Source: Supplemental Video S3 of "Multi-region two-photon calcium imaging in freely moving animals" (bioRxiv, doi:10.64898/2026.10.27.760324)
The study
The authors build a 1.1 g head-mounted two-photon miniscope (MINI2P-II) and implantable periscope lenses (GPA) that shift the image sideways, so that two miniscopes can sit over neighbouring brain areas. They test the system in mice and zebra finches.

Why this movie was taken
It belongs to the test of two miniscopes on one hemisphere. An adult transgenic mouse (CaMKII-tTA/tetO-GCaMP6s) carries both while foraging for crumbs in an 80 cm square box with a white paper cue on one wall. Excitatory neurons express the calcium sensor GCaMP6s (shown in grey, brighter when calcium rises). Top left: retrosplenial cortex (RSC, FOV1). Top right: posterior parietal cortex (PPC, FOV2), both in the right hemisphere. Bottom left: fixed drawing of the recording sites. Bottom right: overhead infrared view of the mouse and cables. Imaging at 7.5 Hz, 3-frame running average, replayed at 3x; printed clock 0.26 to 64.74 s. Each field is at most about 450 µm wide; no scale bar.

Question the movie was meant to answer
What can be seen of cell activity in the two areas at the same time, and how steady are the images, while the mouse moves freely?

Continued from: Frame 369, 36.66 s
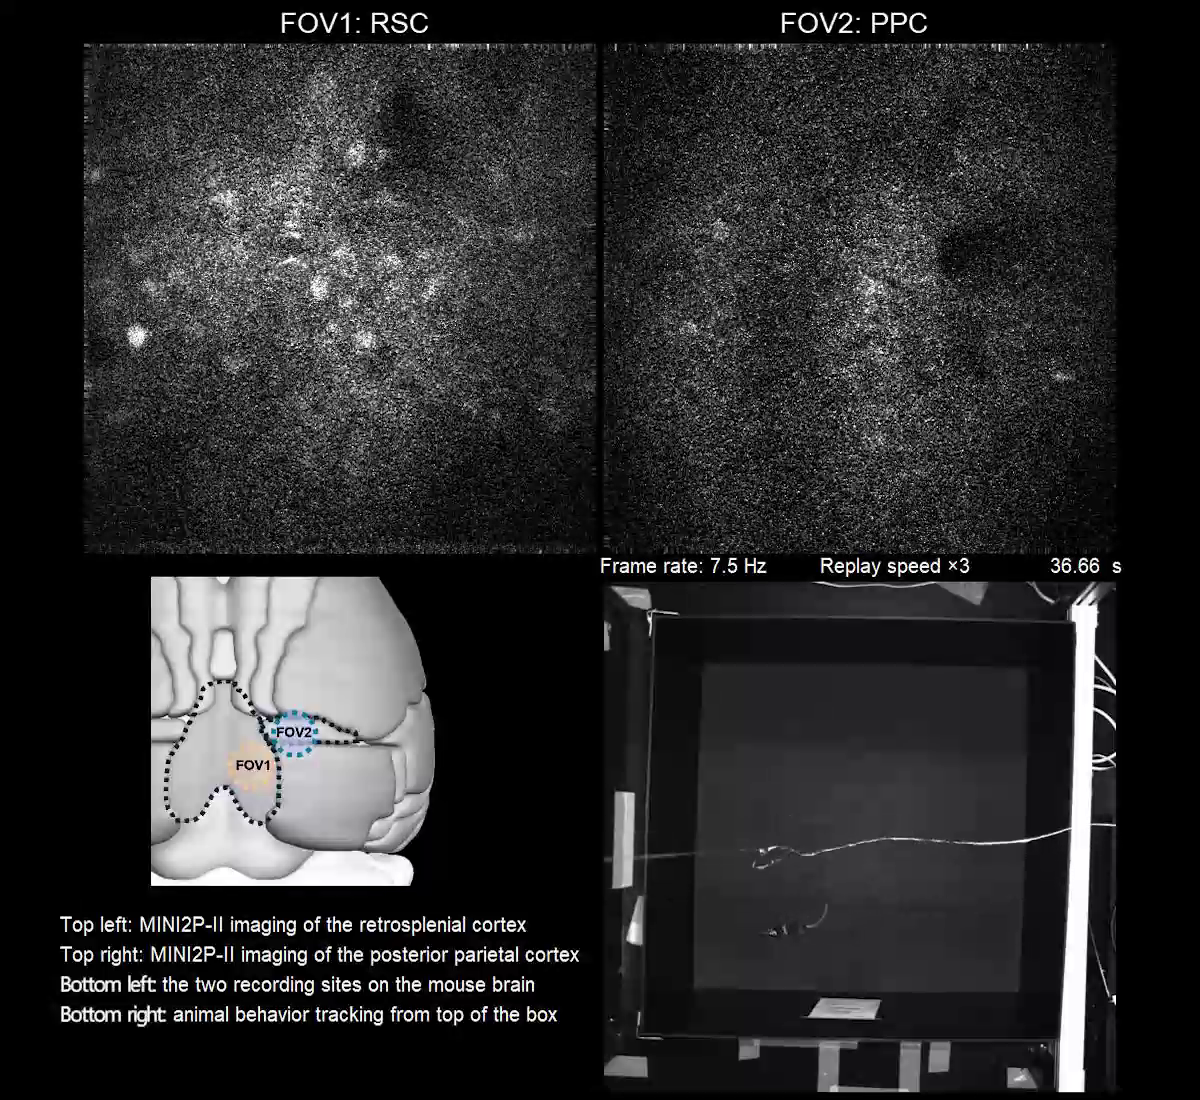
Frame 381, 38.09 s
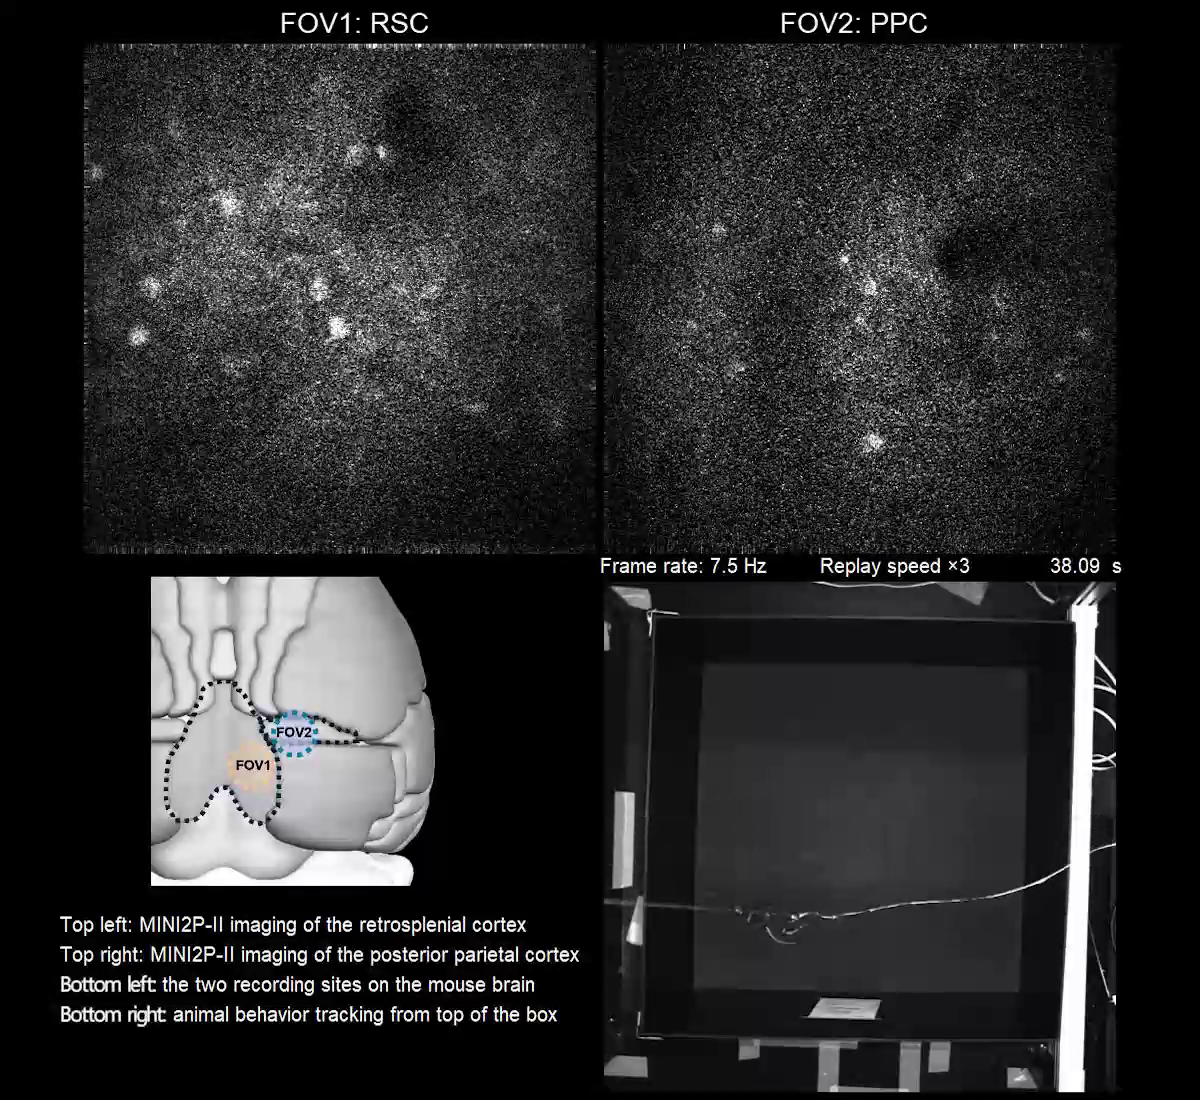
RSC replaces part of its active group within about half a second, as the mouse turns. Two neurons on the side of the field away from the vessel brighten by 37.05 s, one starting near 36.5 s and the other rising steeply at 36.8-36.9 s. Both peak between about 37.2 and 37.6 s and then ease, while the already intense neuron beside them persists. Over the same period a lower mid-field cell fades and the arcs beside the small dark structure dim. Recruitment then continues: a small soma at the vessel edge is bright by 37.57 s, and a neuron beside the persistent central soma rises by 37.7 s, suggesting a later, separate burst.

PPC also gains activity. A soma near the vessel strengthens by 37.31 s, and the cell far below it that flared near 34.45 s reappears by 37.05 s, weakens at 37.57 s and is brightest at 38.09 s, probably from renewed firing, when another small soma also lights up.

The mouse swings from facing along the cue wall to facing away from it, mostly between 36.9 and 37.2 s. The first RSC cells brighten just before or as this turn begins, so their firing could reflect turn preparation or the head rotation itself, which many mouse RSC neurons encode [PMC8823706], rather than the new heading. The later cells need not share that drive.

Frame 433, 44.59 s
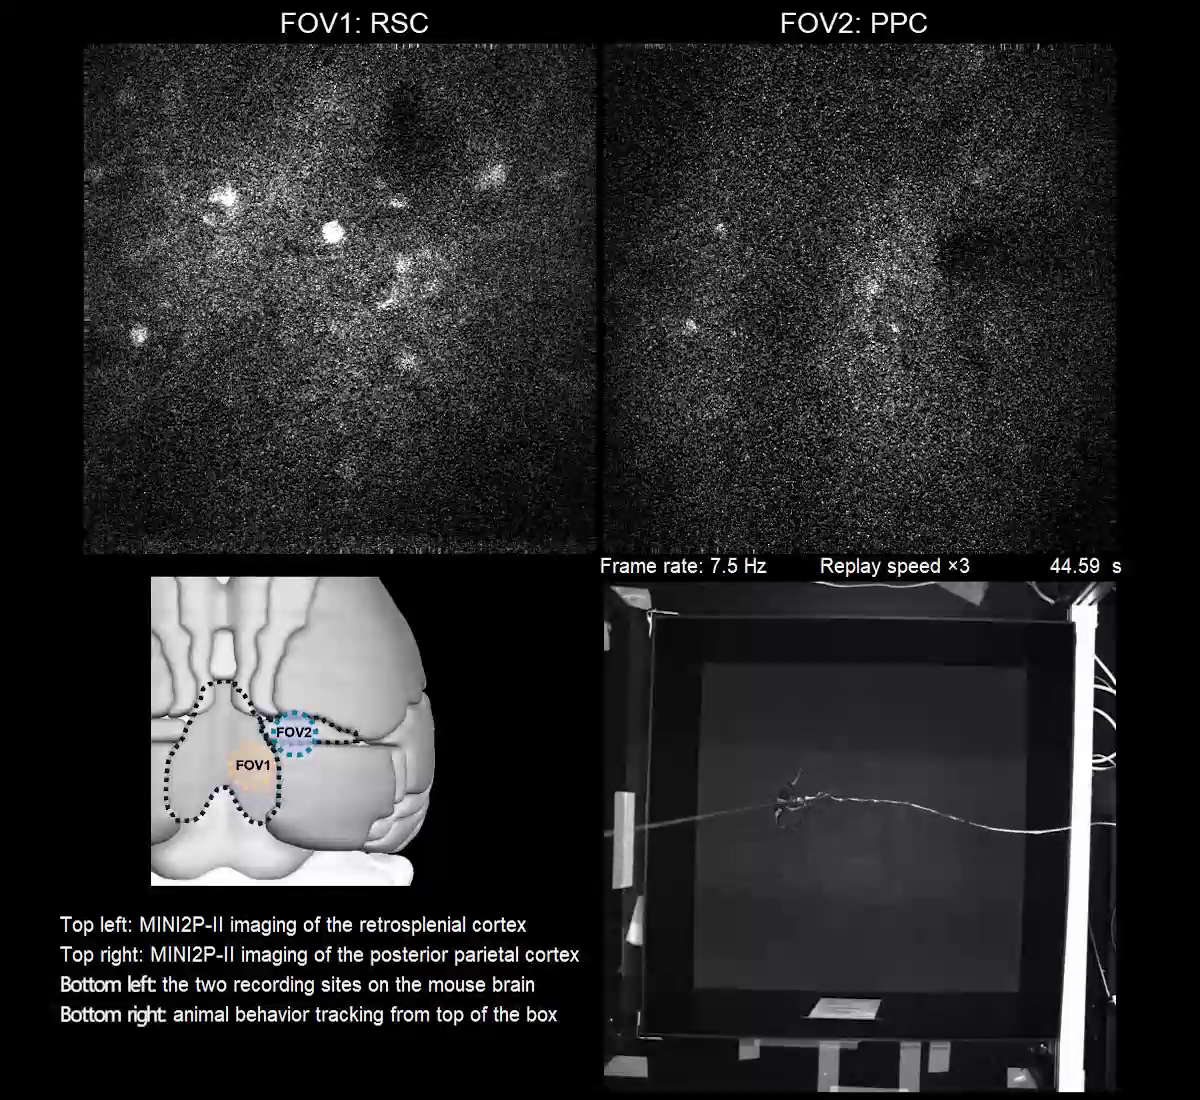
RSC and PPC both recruit new neurons as the mouse crosses toward the middle of the box and after it stops, but only RSC keeps its group going. In RSC, the central pair dims by 39.26 s, and two adjacent mid-field somata rise by 39.9-40.4 s. One fades by 41.34 s. The other dips at 42.51 s and is the brightest cell at 44.59 s, too long for one transient, so it probably bursts repeatedly. A cluster on the side away from the vessel lights up from about 41 s, one cell flares briefly near 41.6 s, and another by 43.42 s. The intense neuron on the far side peaks near 39.3 s, fades by about 42.5 s and returns from 43.9 s.

In PPC, the cell far below the vessel fades first. Two neighbours near the vessel brighten by 40.17 s. Two somata far from it and one beside it then become intense by 41.6-42.2 s and stay so for about 1-2 s. Nearly all are dim by 44.59 s, as expected if firing slowed and the sensor decayed.

The mouse walks away from the cue until about 41.3 s, then mainly reorients in place. PPC's first pair appears during the walk, but its strongest activity comes after it, so locomotion alone cannot explain the rise; reorienting or position could. The recurring somata hold their positions through the walk.

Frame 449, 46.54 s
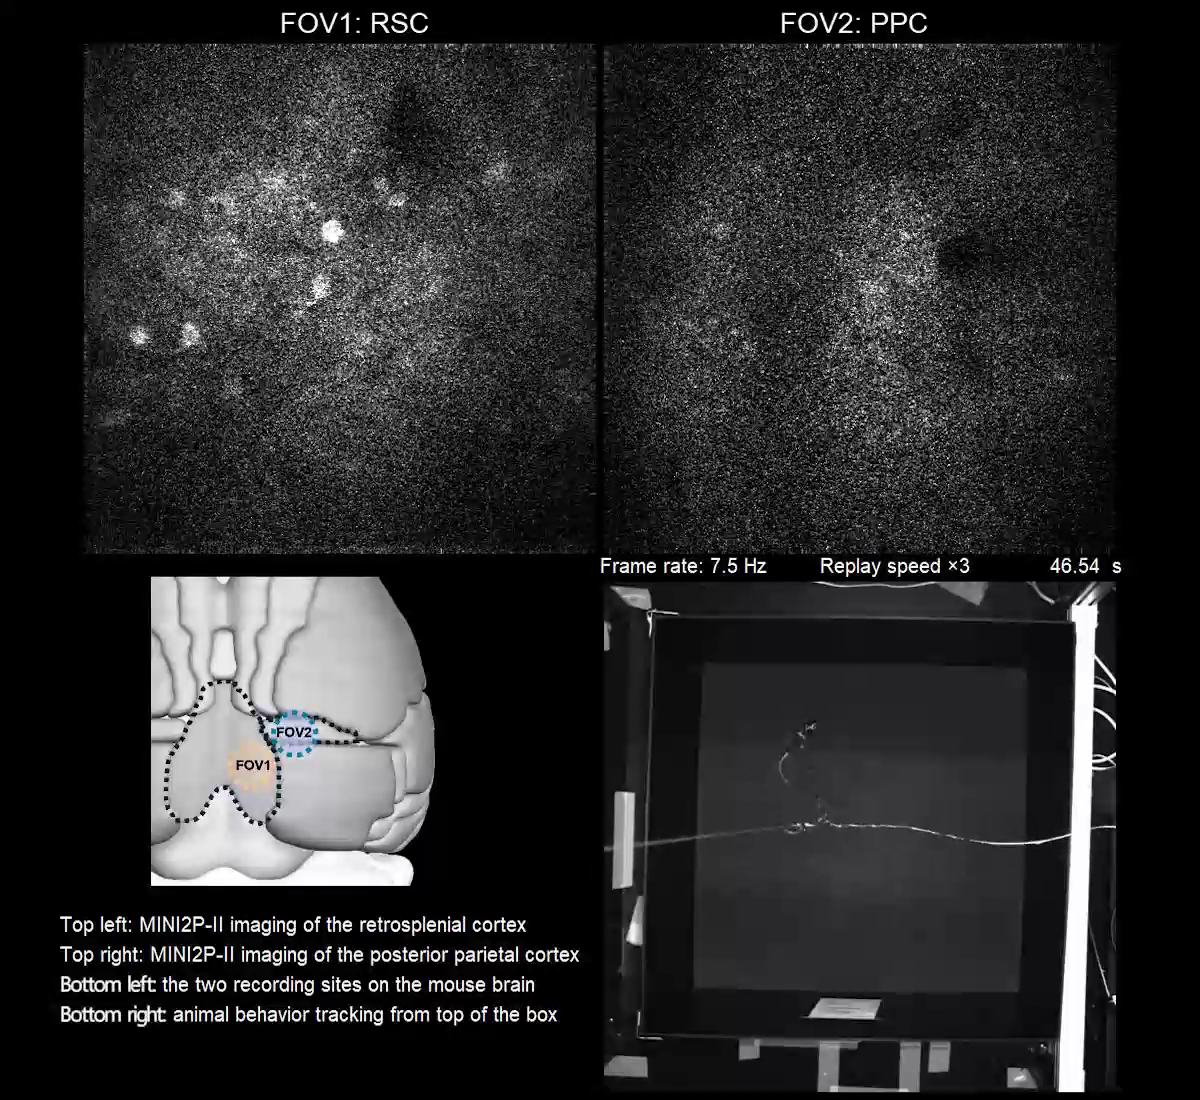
RSC replaces several active neurons around one that keeps firing as the mouse turns around, while PPC only flickers briefly. The brightest mid-field RSC soma stays intense throughout, so repeated bursts probably continue to sustain it. A lower soma on the vessel side strengthens by 44.8-45.2 s and fades by 46.15 s, and another nearer the vessel shadow rises to a peak near 45.5 s, as expected after short bursts. An upper soma on the far side declines more gradually while a neighbour becomes clearer by 45.63 s. The soma just below the persistent neuron is faint from 45.24 s and bright only by 46.54 s, whereas the cell beside the steady far-side neuron flares abruptly after 46.15 s. These separate time courses point to individual drive rather than a shared rise.

In PPC, a small soma far from the vessel brightens near 45.2 s, and small somata beside the vessel light weakly from about 45.5 to 46.3 s; no strong burst is evident.

The mouse swings around from facing the cue side between about 44.8 and 45.7 s, then walks away from the cue by 46.5 s. The RSC changes up to 45.6 s therefore overlap the turn, and the late flares overlap the walk, so heading, head rotation or self-motion could contribute to both.

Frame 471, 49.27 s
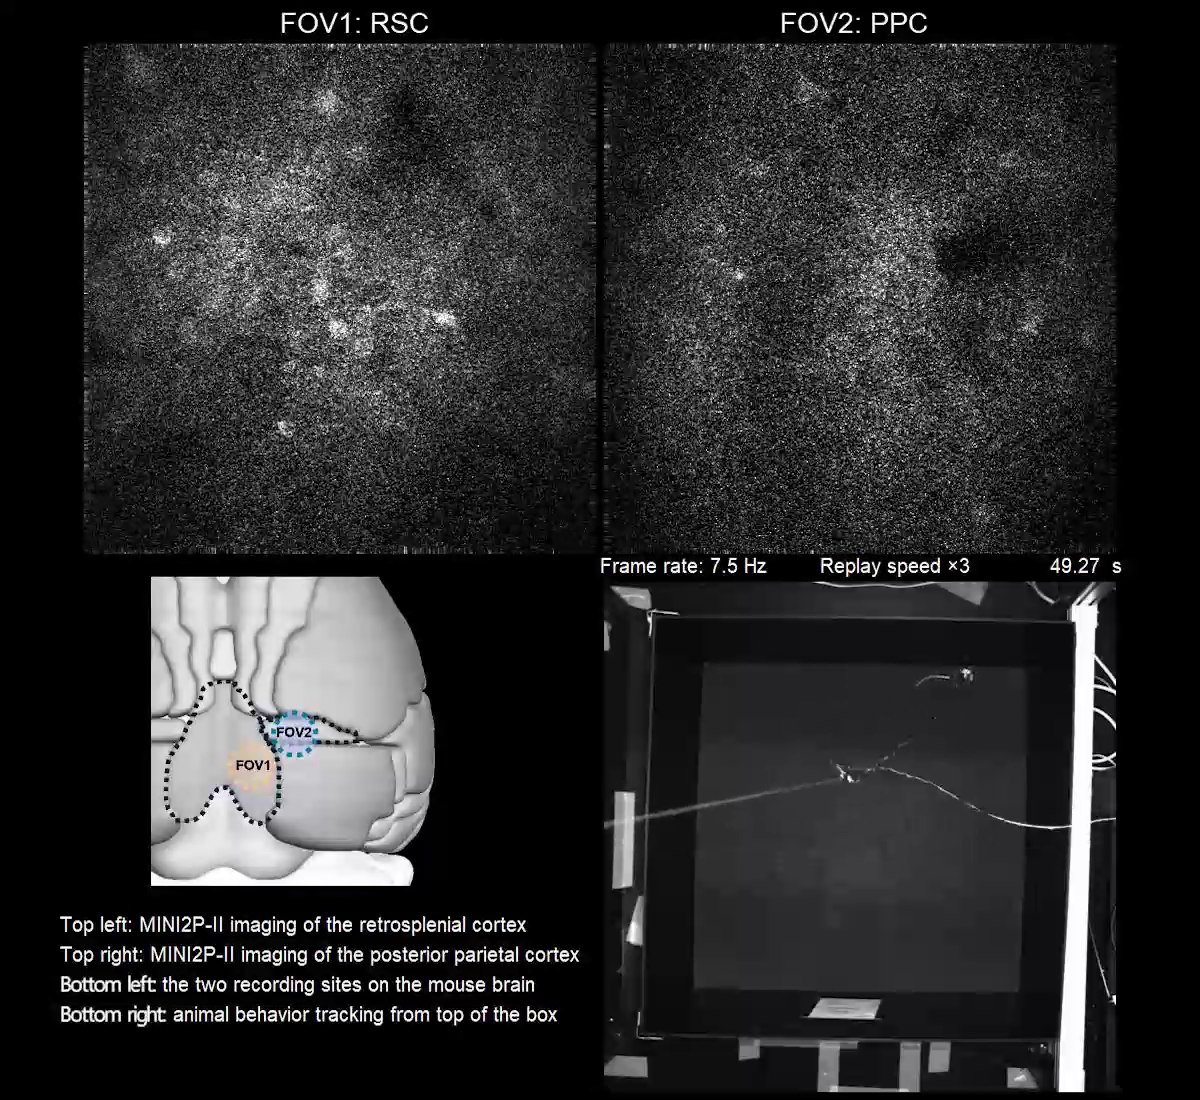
RSC moves its activity to different neurons as the mouse walks toward the far corner, away from the cue. The long-active mid-field neuron fades from about 47.5 s and is faint by about 49 s, so its sustained firing has probably ended. The soma just below it strengthens by 47.06 s with a short attached process, probably a proximal dendrite, that dims well before the soma does. A lower neuron is brightest around 47.5-48.5 s while the pair on the side away from the vessel declines. Neurons in the upper far-side part of the field rise by 48.49 s, and more join by 48.88 s, including one near the vessel. By 49.27 s the first of these is fading but others remain, a soma beside the central cell lights up, and a neuron on the opposite side flares with a thin process beside it, along with a small soma low in the field.

PPC shows only brief activity: small somata both far from the vessel and beyond it brighten around 47.1-47.5 s and fade by about 48.4 s, and two others light up in turn at 48.4 and 48.9 s.

Locomotion, position or heading could drive the RSC sequence. Recurring RSC somata keep their places, which argues against lateral tissue shift, though the RSC vessel shadow loses some contrast near 49 s, so a slight focus change is possible.

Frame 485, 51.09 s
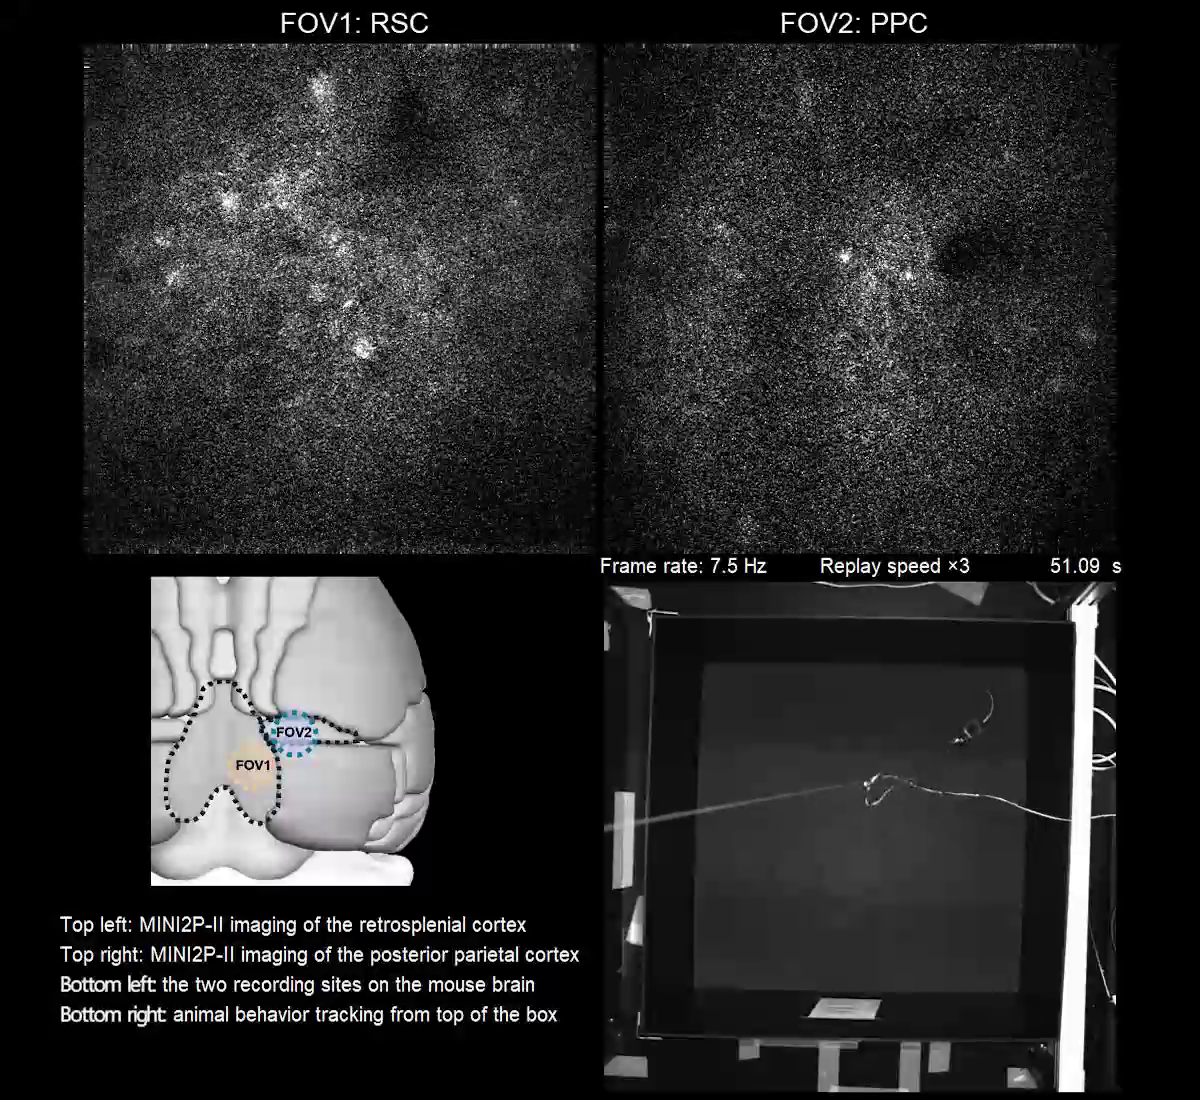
RSC hands activity from one group of neurons to another as the mouse turns back from the far corner toward the cue side. The neuron that flared at 49.27 s fades over about a second. Its neighbouring thin process is gone by 49.92 s while the soma is still visible, as expected if it is that cell's dendrite clearing calcium faster. On the opposite side of the field, a soma flares by 49.53 s and then eases. In the centre, a third neuron beside an already active pair lights up by 49.92 s and stays intense while the pair dims, which suggests separate bursts.

The mouse turns mostly between about 49.9 and 50.2 s, so the first flare precedes most of the turn and could reflect its preparation or early head movement. By 50.83 s, a small cluster with thin processes and a neuron beside the vessel are brighter, so new heading or self-motion input is plausible.

PPC stays nearly silent through the turn, then one small soma near the vessel brightens from 50.44 s and another by 51.09 s. Its recruitment is later and much smaller than RSC's.

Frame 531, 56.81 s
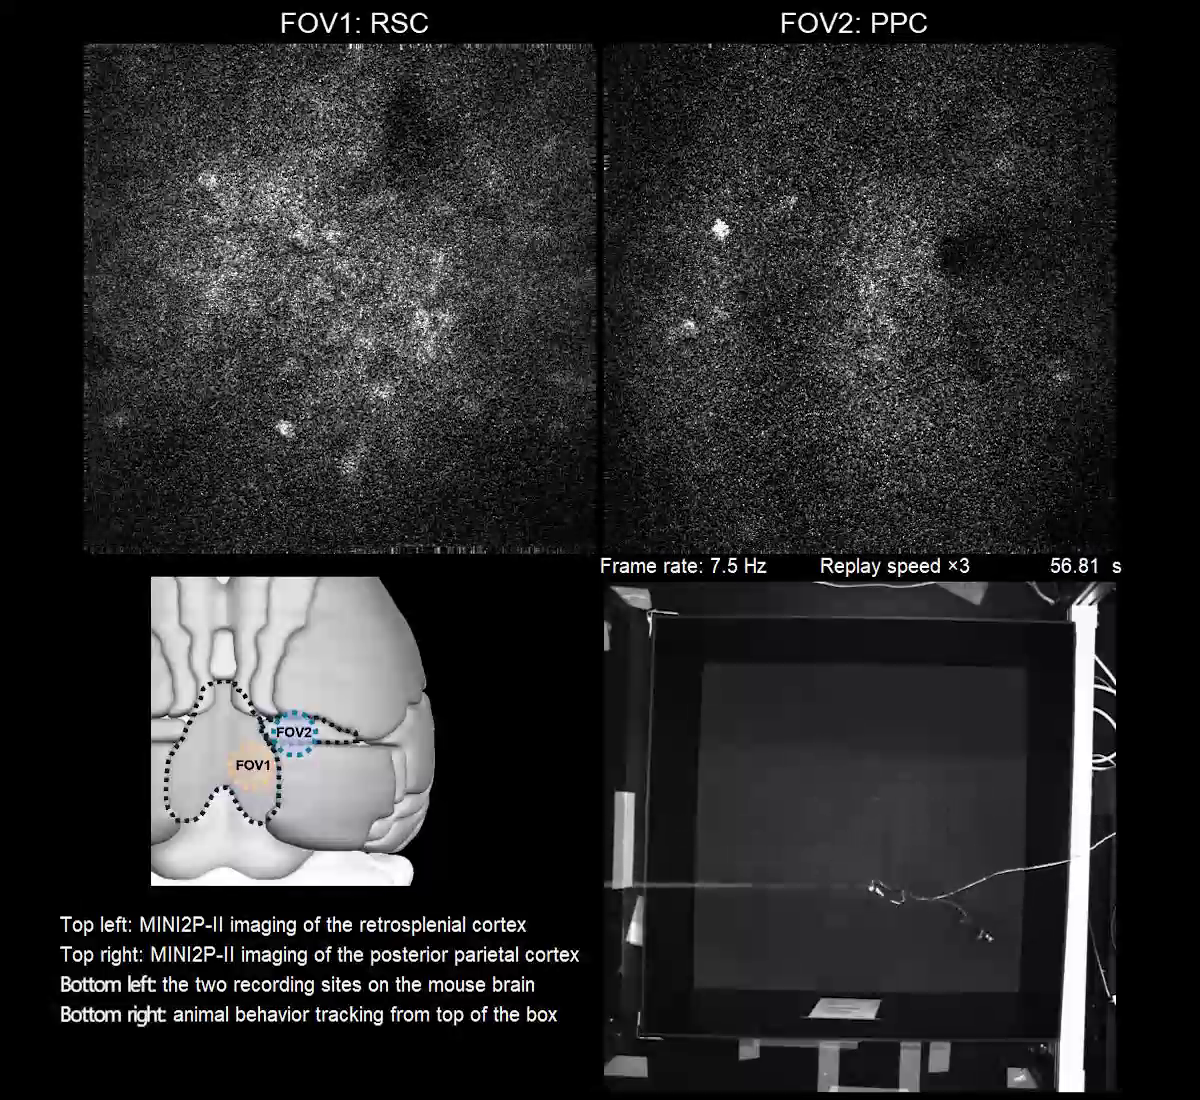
RSC goes through a brief lull, then builds a new small group of neurons as the mouse walks through the box interior and heads toward the cue. By 52.00 s the previously bright cells have largely faded, as expected if their burst firing ended. Between about 52.3 and 52.9 s a central soma and one near the vessel brighten, and a thin process, probably a dendrite, lights up. Two adjacent somata are bright beside its position by 53.95 s, when the central soma is most intense. One of the pair weakens before the other, so they probably burst separately. By 56.81 s all three are dim and a lower soma flares.

PPC follows RSC by only about half a second: its two earlier cells are gone by 52.1 s, two somata brighten together by 53.0-53.3 s, and others, including the neuron of the earlier strong bursts, follow by 54.1-54.7 s. Most then fade before a soma far from the vessel flares intensely by 56.81 s.

The mouse faces the cue by about 53.95 s, after recruitment has begun in both areas, and then walks toward the corner beside the cue wall. Position, locomotion or turn preparation could contribute, but this single overlap cannot separate them.

